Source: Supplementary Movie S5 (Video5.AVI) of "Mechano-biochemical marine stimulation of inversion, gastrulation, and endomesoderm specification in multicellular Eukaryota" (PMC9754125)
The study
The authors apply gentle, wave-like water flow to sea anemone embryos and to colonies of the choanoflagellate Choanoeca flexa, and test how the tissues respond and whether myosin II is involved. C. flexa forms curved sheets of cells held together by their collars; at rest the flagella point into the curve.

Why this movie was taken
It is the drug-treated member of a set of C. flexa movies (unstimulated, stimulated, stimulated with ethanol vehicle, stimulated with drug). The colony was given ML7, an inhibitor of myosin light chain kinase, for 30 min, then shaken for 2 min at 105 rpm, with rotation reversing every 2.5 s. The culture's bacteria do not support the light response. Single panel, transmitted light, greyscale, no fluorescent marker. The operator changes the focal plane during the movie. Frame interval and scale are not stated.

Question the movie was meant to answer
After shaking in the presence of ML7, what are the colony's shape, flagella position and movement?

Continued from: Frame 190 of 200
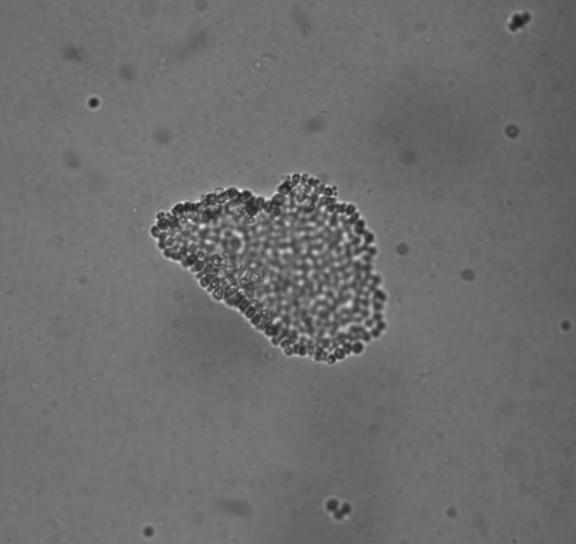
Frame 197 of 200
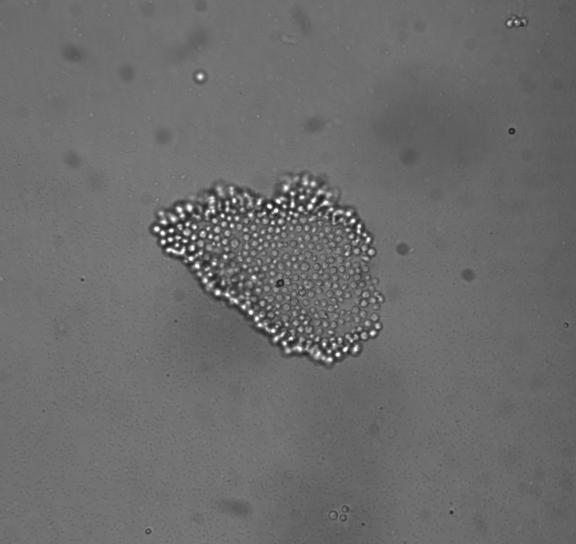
The colony stays a relaxed, uninverted cup whose free margin bends both ways. Three positions appear between the pointed end and the notch: fully bulged, flattened by about a cell width, and partly bulged again. The trio's slowly changing angle gives a way to rank them. The fully bulged margin goes with its larger cell above the pair, the flattened margin with an intermediate angle, and the partly recovered one with that cell beside the pair. The margin therefore flexes slowly and at least partly reverses, rather than switching between two shapes, while the notch and lobe stay nearly fixed. That suits a floppy free edge pushed by beating flagella or water. Inversion would need a sustained bend across the whole sheet.

The floor-level view at the end repeats an earlier picture exactly, so the evenly spaced central bodies and the dark speck in it are not new evidence.

A single cell beyond the colony's blunt end stands at two points about three to four cell widths apart, on the path of the swimmer that skimmed that end. Some motility persists under ML7; the colony's own flagella remain unresolved.

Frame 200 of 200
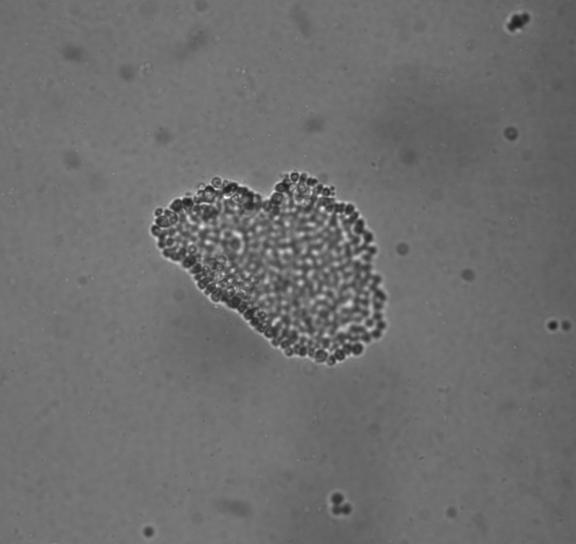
The colony ends as it began: a relaxed, uninverted cup that stays in place. From floor to wall, the spaced central bodies turn dark and then dissolve into the lattice, and the raised rim sharpens last, with the same notch and nearly the same outline.

The bright cell beyond the notched side lies progressively farther from the colony in these frames, by about four or five cell widths and then about three, and darkens as focus rises, placing it well above the floor. It is almost certainly swimming, although some positions between are missing or stored elsewhere. The last frame belongs to another moment: the trio stands at its other angle, and the cell beside a settled one beyond the blunt end is the swimmer that skims that end.

Under ML7, then, shaking leaves an open, non-travelling colony without any outward fringe while some cells swim. In the movie that is probably the vehicle control, the colony bears a conspicuous fringe of flagella and tilts, turns and shifts. That contrast supports a need for myosin II in turning the flagella outward, but one colony each and possible floor contact here leave it short of proof, and the inward flagella are inferred rather than resolved.

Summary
*Choanoeca flexa* cells form a one-layered sheet joined collar to collar. In other work, apical actomyosin contraction probably drives the flip of the sheet from flagella-in to flagella-out [PMC7616088]. Here, after ML7 and shaking, the colony stays an open, uneven, notched cup in every frame. The stored frames do not run in time order, and a few are exact repeats (113, 163 and 197 are one picture). Swimming cells, a turning trio and the focus each change smoothly only when the frames are rearranged, so apparent jumps and returns are not real events. Neither the frame interval nor the direction of time is known.

At wall level (frames 1, 151, 200) the raised rim is sharp. At the central layer (57) and near the floor (113), the same central bodies appear as a spaced single layer, with rim and lobe bright above them. Changes in apparent crowding follow focus, and the central cells shift by far less than a cell width, so there is no contraction or travel. The margin between pointed end and notch flexes slowly, inward by about one cell width and then partly back (bulged 180, flattened 190, partly recovered 193). Over the whole movie the loose trio makes about one quarter turn, and single cells swim past on three or more smooth paths. One skims the colony's blunt end (12, 182, 174, 183, 19, 21, 24), one crosses beyond the pointed end and notched side (26, 53, 49, 55), and one runs on a line to or from the notched side (121, 92, 113, 57).

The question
The movie answers mostly. Shape is clear: after shaking in ML7, the colony is a broad, shallow cup, not a compact ball (1, 57, 113, 151, 200). Movement is clear: it stays in place and only flexes at its edges. However, its centre probably lies on or near the floor (113), which could itself prevent travel. Flagella position is inferred, because collars and flagella are unresolved, but the inference is good. No fringe extends beyond the bodies at any depth (1, 40, 113, 151), whereas in the companion movie that is probably the vehicle control a fringe of fine flagella, up to about two cell widths long, surrounds the rim, and that colony tilts, turns and shifts. Another companion colony also bears a fringe, and two do not; the files do not say which treatment each had. The contrast fits a need for myosin II in the response to flow, but rests on single colonies and on one inhibitor.

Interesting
First, single cells swim while the colony stays put. ML7 may spare flagellar beating while limiting sheet bending. I am almost sure of the swimming, since each cell traces one smooth path, but not that these cells came from the colony or are *C. flexa*. High-speed imaging of flagella, with and without ML7, and tracking of labelled colony cells would test this.

Second, the margin is curled unevenly, with a notch and a tongue of cells apparently folded over the cup (1, 125, 151), and one stretch of it flexes slowly while the centre holds. The flexing and the trio's turn begin at about the place in the sequence where a swimmer passes, so moving water may push both. Alternatively, free edges may be more compliant, or shaking may have torn or fused sheets. The curl is probable; its cause is unknown. Imaging the same colony in three dimensions before and after shaking, with defined local flow, could separate these.

Third, one body in the sheet is larger than its neighbours and persists at every level (57, 113). It could be a cell preparing to divide, but confidence is low. DNA and tubulin staining, or hours of time-lapse, would tell.

